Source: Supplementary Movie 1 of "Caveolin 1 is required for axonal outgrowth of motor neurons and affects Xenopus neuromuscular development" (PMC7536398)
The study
The authors reduce Caveolin-1 (Cav1L) in Xenopus laevis embryos with Morpholinos, either translation-blocking or splice-blocking, and examine swimming, muscle structure and motor neurons. A control Morpholino (Co MO) is used for comparison.

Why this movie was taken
It belongs to the set filming the response of tadpoles to a touch. It most likely shows the control group, injected with Co MO in one blastomere at the two-cell stage, but no label in the frames confirms the treatment. mGFP RNA was co-injected as a lineage tracer; no fluorescence channel is shown here. The view is a single panel of whole tadpoles in a dish. Colours are those of ordinary light, not of markers. The exact stage, frame interval and scale are not given for the movie, and no clock or scale bar is visible in the frames provided.

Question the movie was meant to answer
Do the tadpoles move when touched, and if so, how do they move and along what path?

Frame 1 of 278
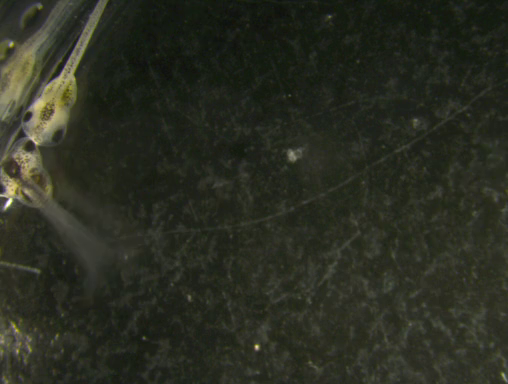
These Xenopus tadpoles swim by shortening the segmented muscle blocks on the two sides of the tail alternately, sending bends toward its tip. In well-studied younger tadpoles, skin sensory neurons (Rohon-Beard cells in the trunk and tail, trigeminal neurons in the head) detect touch and recruit hindbrain and spinal interneurons. Crossed inhibition keeps left and right out of phase, while motor neurons release acetylcholine onto the muscle to make each side contract. A touch therefore tests the whole chain, from sensation to force. If Caveolin-1 is needed in motor neurons or muscle, its loss could weaken the response or, after one-sided injection, unbalance the two sides and curve the path. These animals are probably controls, showing the intact response.

One tadpole is already active: its head and trunk are sharp, but its tail smears into a fan, so the tail is sweeping side to side within a single exposure. Its head is against the dish edge and a neighbour's head, so the beating may be yielding little forward travel. The neighbour's tail is straight and sharp, consistent with rest; the similar outline beyond the dish edge mirrors its posture, so it is probably the neighbour's reflection rather than another animal. Pigmented eyes and scattered melanophores suggest larvae well past hatching. No touch is identifiable yet, so what started the beating is unknown.

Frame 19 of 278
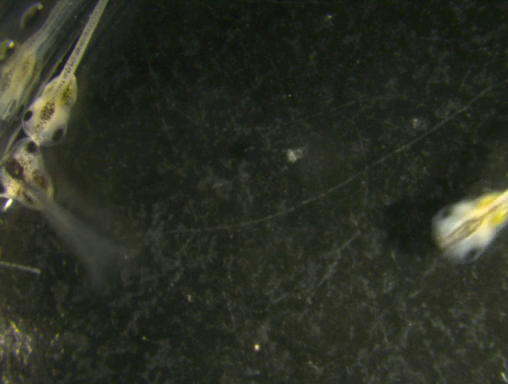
A third tadpole swims into view head first, from the side of the dish opposite the resting group. Its snout is in view by frame 12 and keeps advancing, roughly along its body axis. The steps between distinct images shorten only slightly (frame 17 repeats 16), so any slowing is small. Thrust presumably comes from alternating tail contractions, but its tail is out of view. Its shadow lies well apart from its body, so it is swimming above the dish floor, and its soft outline may be defocus rather than speed. No touch is visible, so this could be a response begun out of view or spontaneous swimming, which becomes common in Xenopus once larvae reach feeding stages (PMC4808108).

The tadpole at the edge keeps its tail fanned throughout while its head stays put, and its neighbour remains still. Sustained beating without travel fits less well with a brief escape. Free-swimming Xenopus larvae are known to be continuously active using muscle of the rear tail (PMC4808108), so this is probably station-holding, with the motor rhythm running spontaneously.

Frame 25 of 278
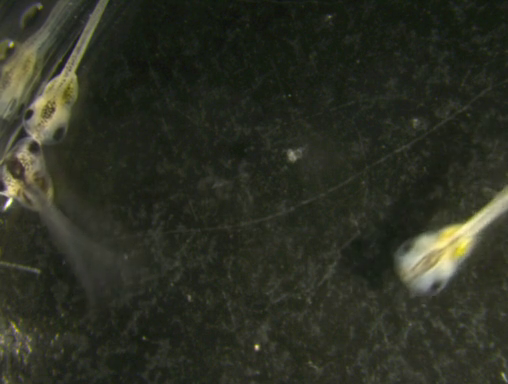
The third tadpole is cruising forward in a nearly straight line, driven by steady thrust that its left and right tail muscles probably share evenly. Its head moves along the body axis by about the same distance in each new image, with almost no turn; the apparent pauses at frames 20 and 24 are repeated images. The slowing suspected earlier has therefore not continued. A passive glide should lose speed to drag, so the motor rhythm is probably still running.

The root of its tail is now in view and stays straight, with no broad fan, so any propulsive bending must lie farther back, probably toward the tip, which is still out of view. That fits the low-amplitude cruising of feeding-stage larvae better than the large body bend that opens an escape. This short path shows no left-right imbalance, but the treatment is unlabelled and no touch is visible. The tadpole at the edge keeps beating in place, and its neighbour stays at rest.

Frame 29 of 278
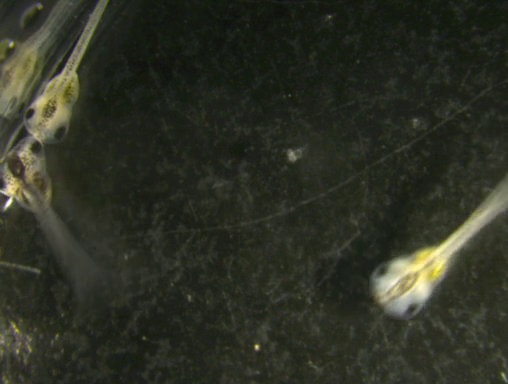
The third tadpole is still powering its own swim, and the beating part of its tail is now coming into view. The tail base stays narrow and sharp behind the trunk, but by frame 29 the tail widens into a soft blur farther back. This supports the earlier inference that the muscle blocks near the trunk bend little while side-to-side sweep grows toward the tail tip. It also makes a passive glide less likely. The spinal rhythm is probably still driving left and right muscles in turn, although single strokes cannot be resolved.

The tadpole keeps a nearly straight heading, consistent with balanced thrust, and its head barely swings. Its advance eases slightly after the first step (frame 27 repeats frame 26), too little to show that the swim is ending. No touch is visible.

The tadpole at the edge still beats without travelling, but it is not fixed. Its fan is swinging slowly toward the dish edge, while its head and trunk turn by a couple of degrees the same way. Slightly uneven tail drive could do this, as could symmetrical thrust against the edge and neighbour. Its neighbour remains at rest.

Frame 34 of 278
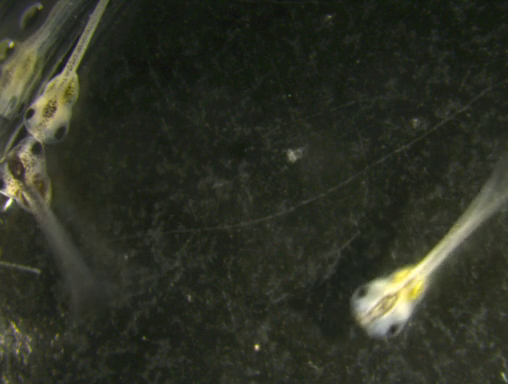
The third tadpole keeps swimming under its own power, and its tail now shows directly that the beat reaches both sides. Over this stretch the narrow tail base opens into a wedge of blur that spreads to either side of the body axis as more of the tail comes into view. Left and right muscle blocks must therefore be bending it in turn within single exposures, with sweep growing toward the tip. This further weakens the idea of a passive glide.

The slight easing noted earlier has held: its head now advances by about a quarter less per distinct image than over frames 21–26 (frames 30 and 33 are repeats). A somewhat slower rhythm is one possible reason, but single strokes are unresolved. The path over this stretch stays almost straight, suggesting well-matched force from the two sides, with little head recoil, probably because the stiff front of the body bends so little.

The tadpole at the edge keeps beating as its slow pivot toward the dish edge continues, and its neighbour remains at rest. No touch is visible, so the frames still do not test the reflex.

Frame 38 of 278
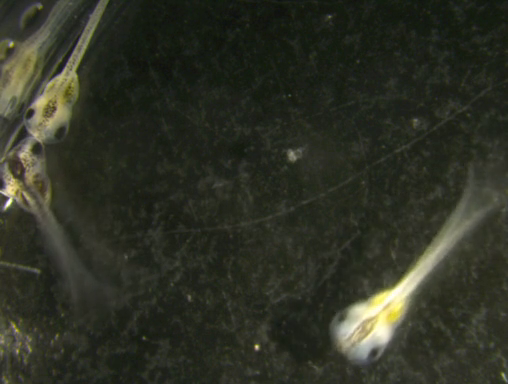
The third tadpole keeps cruising under its own power, and its tail now shows the limits of each stroke. Behind the narrow tail base the blur splits into a Y, with two distinct edges and a fainter middle. The tail is probably lingering where it reverses, as one side's muscle finishes its pull and the other takes over, and passing quickly through the midline. The two arms lie about equally far from the body axis, so left and right sweeps are similar in size. This is more direct evidence for balanced motor drive than the path alone, although no treatment label lets us assign it to controls.

The head advances in fairly even steps (frame 37 repeats 36), with a heading change of at most a few degrees, so the rhythm is neither fading nor steering strongly.

The tadpole at the edge shows a similar fan without travelling, and its neighbour stays at rest. No touch is visible.

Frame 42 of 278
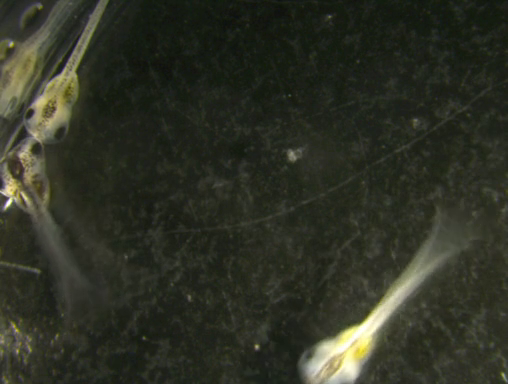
The third tadpole keeps driving itself forward, and with its whole tail now in view, the beat is strongest at the tip yet still small. The fan is bounded on both sides in every image and, even at its widest, spans less than about a head's width, while the tail base hardly bends. A beat confined mainly to the rear suits sustained cruising, which in free-swimming Xenopus larvae is known to use muscle of the rear tail (PMC4808108): it gives thrust with little sideways recoil of the head. An escape turn would instead recruit muscle along much of one side together, and no such C-shaped bend appears.

Both limits recur within each exposure, so the rhythm probably completes at least half a cycle in that time; its frequency cannot be read without the timing. Its heading has drifted by only about ten degrees since it was first tracked at frame 19, a gentle curve rather than a turn. Its pace has not fallen: tail-tip steps are as long as the head's earlier ones.

The edge tadpole still beats in place, its neighbour rests, and no touch is visible.

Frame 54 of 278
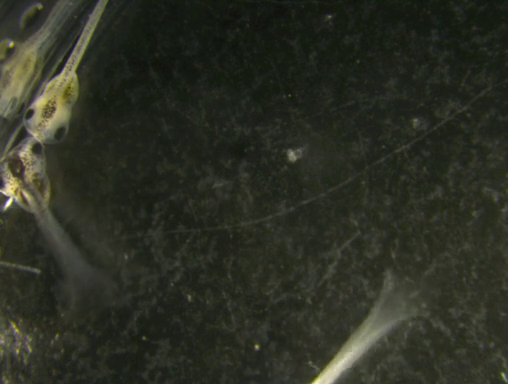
The third tadpole keeps its swim going at a nearly steady cruise. It advances by about one and a half head widths here, with tail-tip speed easing by only about a tenth in the second half, too little to show that the rhythm is running down. The tail-tip fan stays about as wide and still opens to both sides of the axis, so the stroke has not visibly shrunk. Its pace remains below that at entry, and a slightly lower beat frequency at similar amplitude could explain this, although unresolved strokes leave that a guess.

The tail base remains straight and holds nearly the same angle, and the tail follows along that line as the trunk leaves view. Steering drive therefore still looks small, although the head can no longer be checked.

The edge tadpole's fan varies in spread and lean while its head stays put, which fits continued station-holding with varying stroke or sampled phase. Its neighbour stays at rest beside the beating animal, and no touch is visible, so the reflex is still untested.

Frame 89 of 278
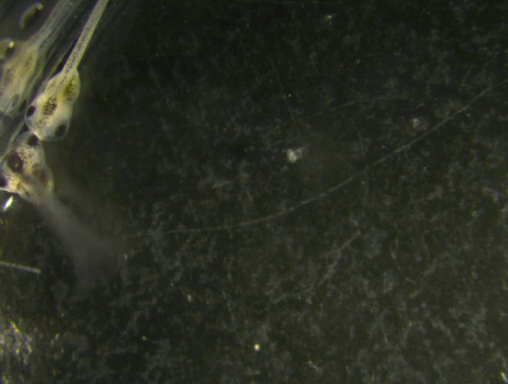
The third tadpole swims out of view still under its own power: its tail fan trails along the same heading and is gone by about frame 77, with bending to both sides still evident while enough of it remains visible. Its advance is at least as fast as over the previous stretch, so the swim was not running down. Its spinal rhythm was probably still active as it left, but the end of the swim was not recorded.

The edge tadpole pivots back, undoing its earlier turn toward the dish edge. Its body rotates by roughly ten degrees, swinging the rear trunk and tail toward the open dish, and its head edges slightly closer to the neighbour. By frame 89 the rear trunk is also smeared, so bending or recoil now reaches farther forward. Such a reversal fits small, changing differences between left and right drive, or changing thrust against the dish edge and neighbour, better than a fixed weakness of one side. The neighbour shifts minimally, probably nudged, and its straight, sharp tail still indicates rest. No touch is visible.

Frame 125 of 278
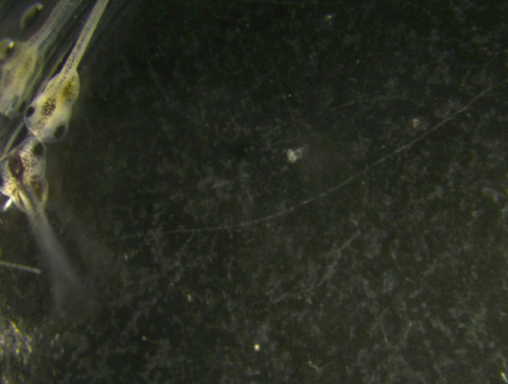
The edge tadpole reverses its pivot while its tail motor rhythm keeps running. Little changes until about frame 101; then its rear trunk and tail swing back from the open dish by roughly fifteen degrees, with most of the turn done by frame 119. Its head shifts the opposite way and eases slightly back from the neighbour, so the body rotates about a point in the trunk. This return argues against a fixed left-right imbalance in nerve or muscle. Brief steering differences between the two sides, or changing push against the dish edge and neighbour, remain possible.

The rear trunk and tail root become sharper from frame 113, while the tail farther back stays blurred. The forward spread of bending noted at frame 89 was therefore temporary, and the beat is again largely confined behind the trunk, as expected for hovering. A faint band on the open-dish side may be a stroke limit or a shadow, so it cannot show unequal strokes.

The neighbour stays at rest, and no touch is visible.

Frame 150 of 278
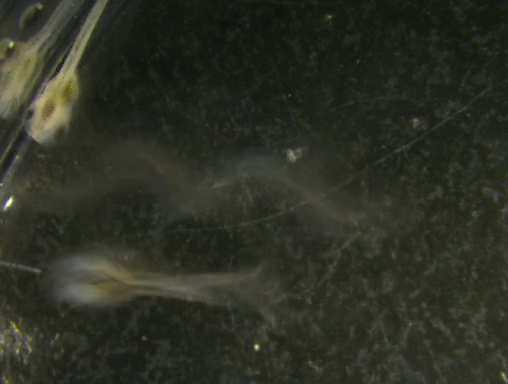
The edge tadpole abruptly switches from hovering to a fast burst. Still beating at the edge in frame 148 (149 repeats it), it is gone by frame 150, and a wavy streak crosses the open dish. The streak is most likely its path smeared within one exposure, which would mean travel many times faster than the cruiser. Its roughly two undulations suggest that strong left and right contractions now swing the front of the body, as when free-swimming larvae recruit muscle nearer the head for sprints (PMC4808108).

The likely trigger is another tadpole, possibly the earlier cruiser returning. It enters by frame 131, swims while curving by roughly twenty degrees, and its blurred head and wide two-sided tail sweep show stronger, more body-wide strokes than the cruiser's. Its snout meets the image of the hovering tail's fan by frame 148, just before the burst. Contact or displaced water may have excited skin or lateral-line sensory neurons, recruiting brainstem and spinal escape circuits. The two could still lie at different depths, so contact is not proven and a spontaneous start remains possible.

The neighbour's head blurs while its tail stays fairly sharp, probably from a jolt or wake rather than swimming.

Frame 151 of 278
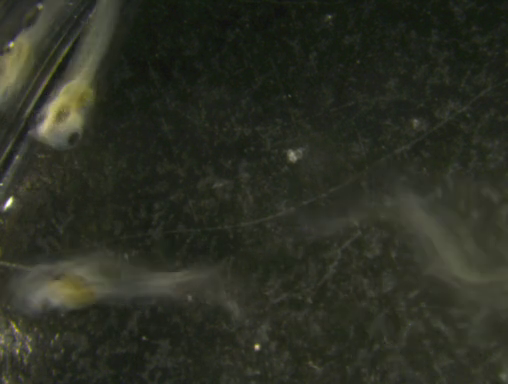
The fleeing tadpole keeps its burst going, so this is more than a single startle flick. Its smear now begins near the end of the previous one and leaves the far side of the view, meaning it covered roughly a body length or more in one frame step. The smear still swings to both sides, more widely than before, as expected if strong left and right contractions alternate along most of the body. Path and body shape are blended in one exposure, so strokes cannot be counted.

The neighbour is no longer still: its head shifts off the dish edge, and its straight tail becomes broad and smeared. It may have begun beating, aroused by contact or water motion, but passive rocking in the wake could look the same.

The approaching tadpole keeps advancing with a two-sided tail fan, its head and trunk still blurred as they have been since it entered, so its strokes continue to swing the front of the body. No experimenter's touch is visible.

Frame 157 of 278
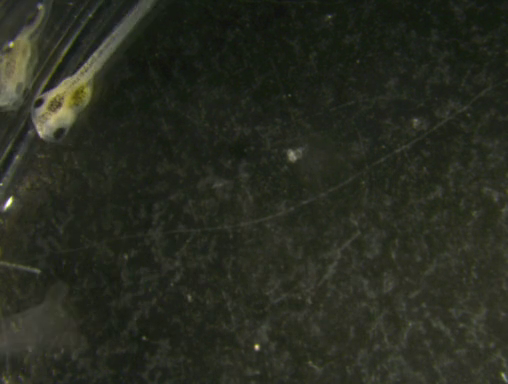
The fleeing tadpole has left view by frame 152, so how its burst ends is not recorded. The neighbour settles rather than swimming off. Its tail is still slightly bowed and blurred toward the tip in frame 152, then straight and sharp by frame 155, while its body pivots by nearly 25 degrees about a nearly stationary head. With no fan driving this turn, the neighbour is probably drifting in leftover water motion. That favours passive rocking over the onset of beating suggested at frame 151, though a single stroke cannot be excluded. Both eyes stay in view, so it is still roughly upright.

The approaching tadpole swims out on the dish-edge side with its motor rhythm still running: its tail fan opens to both sides and is broader than the first cruiser's, suggesting stronger strokes. The last advances shorten and the fan shifts sideways, so it is probably slowing and turning, perhaps near the wall, but its head is hidden. No experimenter's touch is visible.

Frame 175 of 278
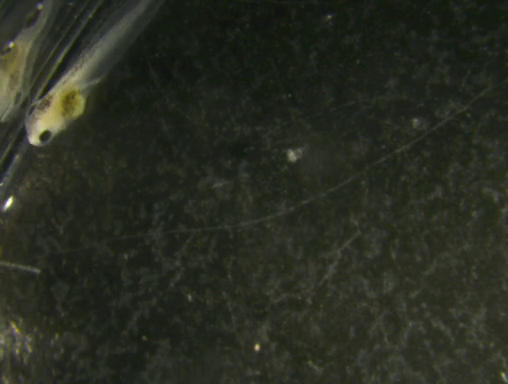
The neighbour rolls slowly from upright onto its side, most likely passively rather than by swimming. Both eyes show at first. From about frame 166 the eye nearer the dish edge slips out of view, the pigmented back turns toward that edge, and the yellow gut turns toward the open dish. The tail broadens in step, but a fine line behind the gut, probably the ventral fin margin or vent tube, becomes distinct. Beating should smear it, so the broadening mostly reflects the flat tail and translucent fin turning side-on. Gravity, contact with the edge or leftover water motion could tip an animal with little active postural drive. Resting on one side need not be abnormal: Xenopus tadpoles a day or so past hatching usually lie that way (PMC8794055), and hatchlings lose their upright posture after bumping a dish wall (PMC5409982). No righting stroke is evident, although a tiny tail-tip flicker cannot be excluded.

The approaching tadpole has left view, and no experimenter's touch is visible, so this animal's reflex remains untested.

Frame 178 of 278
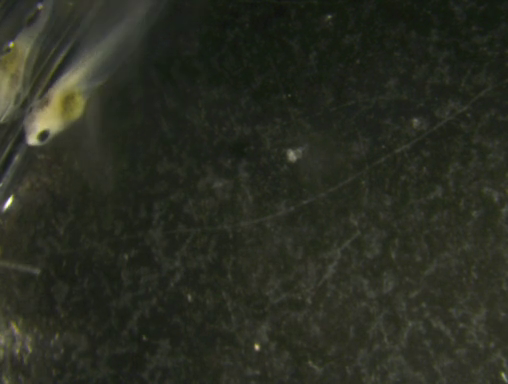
Another tadpole bursts through at escape-like speed, powered by strong, alternating contractions along much of its body. In frame 176 its smear waves to both sides from the open dish to the edge just ahead of the resting neighbour. By frame 177 the smear has turned along the edge and veils the neighbour's head and trunk, and by frame 178 only traces remain beside its gut and tail. The fast animal therefore probably deflected off the wall and kept swimming, but with body shape and path blended in each exposure, strokes cannot be counted. It could be the earlier fleeing animal. The burst began out of view, so an experimenter's touch there is possible but unseen.

The neighbour has not fled: its head and eye are sharp again in the same place, still side-on. Its rear trunk and tail are now blurred, which could be the passing animal overlapping it, rocking in the wake, or the first strokes of its own response. Actual contact cannot be confirmed.

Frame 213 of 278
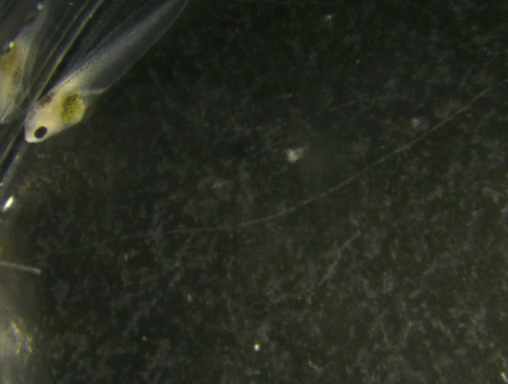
The neighbour rests again after the fast animal's passage, so the disturbance did not set off a sustained swim. Its rear trunk and tail are sharp and straight by frame 184, after swinging about ten degrees farther toward the open dish, and then hold that line through frame 213 with the head in nearly the same place. The blur at frame 178 was therefore mostly the passing animal or brief rocking. A single short stroke before frame 184 cannot be excluded, but a running spinal rhythm would have kept smearing the tail or carried the body away.

The neighbour also stays on its side: one eye, the gut and the fine ventral line behind it remain distinct, with no righting stroke. Its sensory input may have fallen below the threshold for swimming, or its circuits may be damped. In younger Xenopus tadpoles, attachment by the head can stop swimming, and a bump to the head skin can silence brainstem swim neurons for up to minutes (PMC5409982). Weak postural drive is also possible, so its stillness does not show a failed touch reflex.

By frame 213 a diffuse pale shape appears farther along the edge, perhaps another animal arriving, but it is not identifiable.

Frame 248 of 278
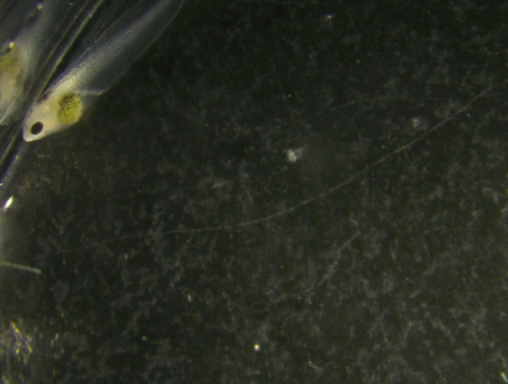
Another tadpole swims head first along the dish edge and past the resting neighbour, but the neighbour does not answer with a swim. The pale shape noted at frame 213 was probably this animal arriving. A bright tail reaches into view by frame 216, and its head enters at the edge by frame 226. A fainter yellowish gut and tail beside it may be its reflection or a second, out-of-focus tadpole. It passes the neighbour's snout in frames 229–231 and runs along its back in frames 232–236. Its blurred head swings slightly, while its trailing tail stays close to the body axis, as in tail-driven swimming rather than large body bends. The translucent tail crosses the neighbour's eye at frame 236, and the animal is gone by frame 242.

The neighbour's tail stays straight and sharp, and its head shifts by less than an eye's width. Its pigmented back narrows slightly, so it has probably rolled a little further, pushed by the wake. Such a close pass should stir its skin and lateral-line receptors, yet swimming circuits were not visibly recruited. High threshold, habituation or damping by contact could explain this; hatchlings likewise often fail to swim from water suction (PMC8794055). Actual contact is unconfirmed, and no experimenter's touch is visible.

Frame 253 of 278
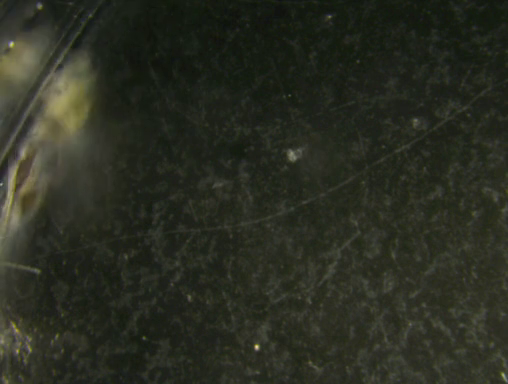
The resting neighbour breaks into a fast turn as another tadpole comes at it nearly snout to snout. The newcomer, recognisable by the pigment stripe along its back, enters along the dish edge in frame 249. In frame 250 its blurred snout lies just ahead of the neighbour's still sharp one. By frame 251 the two snouts meet in the image and the neighbour's head and trunk are smeared (frame 252 repeats 251). By frame 253 its tail has left its former line, and a translucent veil fans out beside the newcomer. So large a change within two distinct images fits a strong bend of the whole body, probably an escape turn.

Touch neurons of the head skin or lateral-line receptors probably recruited brainstem and spinal escape circuits, and these the trunk and tail muscle; hatchling tadpoles turn and swim away from strong suction near the head, a response that needs the lateral line (PMC8794055). Contact itself is not proven, and some passive push is possible. The animal's earlier stillness therefore reflected an unrecruited motor system, not paralysis. Whether this becomes sustained swimming is not yet visible, and no experimenter's touch is seen.

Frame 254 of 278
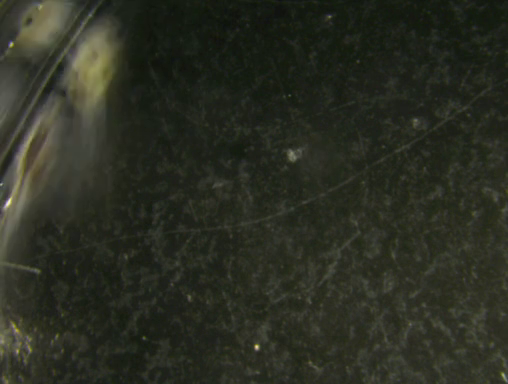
The roused tadpole is now swimming away from the newcomer, so the response has gone beyond a single flinch. Its yellowish trunk advances along the dish edge by roughly its own width in one frame step, while the translucent tail trails behind, beside the newcomer's head. Faint dark spots, probably eyes, lie toward the leading end. The animal, whose snout faced the newcomer at frame 250, has therefore turned nearly right round, which points to a whole-body escape turn.

The newcomer also advances, but a dark gap opens between its snout and the fleeing trunk, so muscle force rather than pushing probably drives the movement. The tail veil spreads broadly across the body axis, as expected if the spinal circuit has moved from a one-sided escape contraction to alternating left and right strokes. Turning and travel within the exposure could also widen it, so the alternation is not proven.

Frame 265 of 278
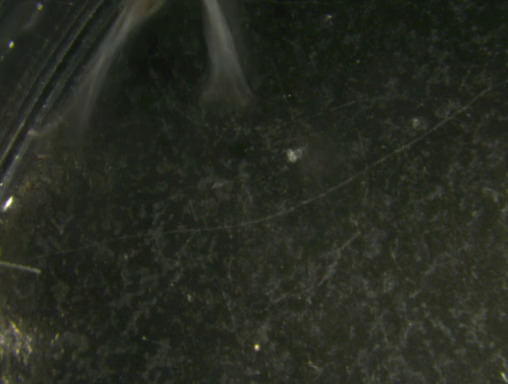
The tadpole that fled has moved from a fast turn into rhythmic swimming. As its trunk leaves view, its trailing tail shows a narrow base ending in a fan with two limits (clear by frame 258), so left and right muscle now alternate. Its tail first withdraws quickly, then slows after frame 258 to about the pace of the first cruiser, while shifting toward the open dish by more than a head width. The escape drive has therefore probably subsided into an ordinary cruise, with some turning or sideways drift.

The newcomer follows rather than fleeing: its pigmented trunk tapers into a translucent tail and advances fairly steadily along the dish edge, with a tail-tip fan by frame 265. Its approach probably roused the resting neighbour through skin or lateral-line receptors, though contact is unconfirmed and spontaneous onset remains possible.

Both spinal rhythms are running, and neither animal shows obvious one-sided weakness. However, no experimenter's touch is visible, so the intended reflex remains untested here.

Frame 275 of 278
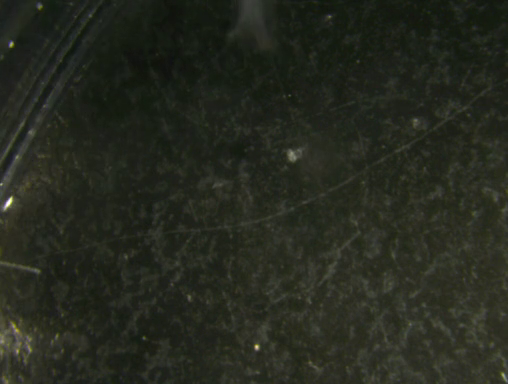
Both tadpoles keep swimming as they leave view, so the spinal rhythm of the animal that fled has outlasted its initial turn. Its tail-tip fan stays about as wide and opens to both sides through frame 275, showing that left and right muscles still alternate. It moves off in modest steps (frame 272 appears to repeat 270), which fits the subsided cruise suggested earlier better than hovering in place.

Its tail also shifts toward the open dish, and the axis turns by only a few degrees, so sideways drift or a gentle turn accompanies the forward travel. Slightly uneven drive to the two sides could cause this, but so could the neighbouring wake or steering along the curved wall; its head is hidden.

The follower withdraws faster along the edge, its tail fan still two-sided around frame 268, and is gone by frame 275. Neither animal is seen to stop, and no experimenter's touch is visible.

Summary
Xenopus tadpoles swim when spinal circuits activate muscle on the two sides of the tail alternately, and sensory input can recruit stronger escape drive. Here that system ran in distinct modes. One tadpole hovered at the dish edge through frame 149, its tail beating while its body slowly pivoted back and forth by about ten degrees. A second cruised through (frames 12–77) on a gently curving path, its fan two-sided and largest at the tail tip. As another swimmer's snout reached the hovering tail's fan, the hovering animal burst away in a wavy, body-wide smear (frames 150–151), probably escaping. Another fast animal passed at frames 176–178. The resting neighbour rolled onto its side by about frame 175 and did not swim off after that pass or a closer one along its back (frames 229–236). When a further tadpole came at it nearly snout to snout, it turned right round and left (frames 251–254), then settled into two-sided beating, still visible at frame 275. Why it moved then, and not earlier, remains unresolved.

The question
The movie answers this partly: it shows how these tadpoles move, but not whether touch makes them move. No experimenter's touch is seen; two companion movies show thin rods touching tadpoles, and nothing like them appears here. Swimming is vigorous and two-sided. The cruiser's heading drifts by only about ten degrees (frames 19–38), a later swimmer curves by roughly twenty (131–149), one animal crosses the dish in a wavy burst (150–151), and another turns and swims off (251–275). None loops, whereas a tadpole in one companion movie swims repeated tight circles. Responses to neighbours are likely at frames 150 and 251, but contact is unconfirmed. Xenopus larvae also swim spontaneously once they reach feeding stages (PMC4808108). No lasting one-sided weakness appears, and the hovering animal's pivots reverse, though treatment and injected side are unlabelled.

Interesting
1. Swimming mode changes with how far forward bending reaches: the rear tail during hovering and slow cruising (frames 38–54), farther forward in a more vigorous swimmer whose head blurs (131–151), and most of the body during bursts (150–151). This matches the known recruitment of muscle nearer the head for sprints (PMC4808108). Whether faster fibres are added is a guess. High-speed video with recordings from motor nerves along the body would test it.

2. The same tadpole stayed at rest through two close passes but left after a third approach (frames 176–178, 229–236, 250–254). Threshold, habituation, stimulus direction or damping after a bump to the head, known in hatchlings (PMC5409982), could explain this; confidence is low. Only the last approach was head-on. Calibrated touches or water jets, with and without wall contact or lateral-line ablation, would separate these.

3. Tadpoles may trigger one another's escapes (frames 148–150, 249–254), which would confound touch tests in groups. Timing makes this plausible, but there are only two cases and spontaneous starts remain possible. Comparing start rates of isolated and grouped animals, using tracked video, would test it.

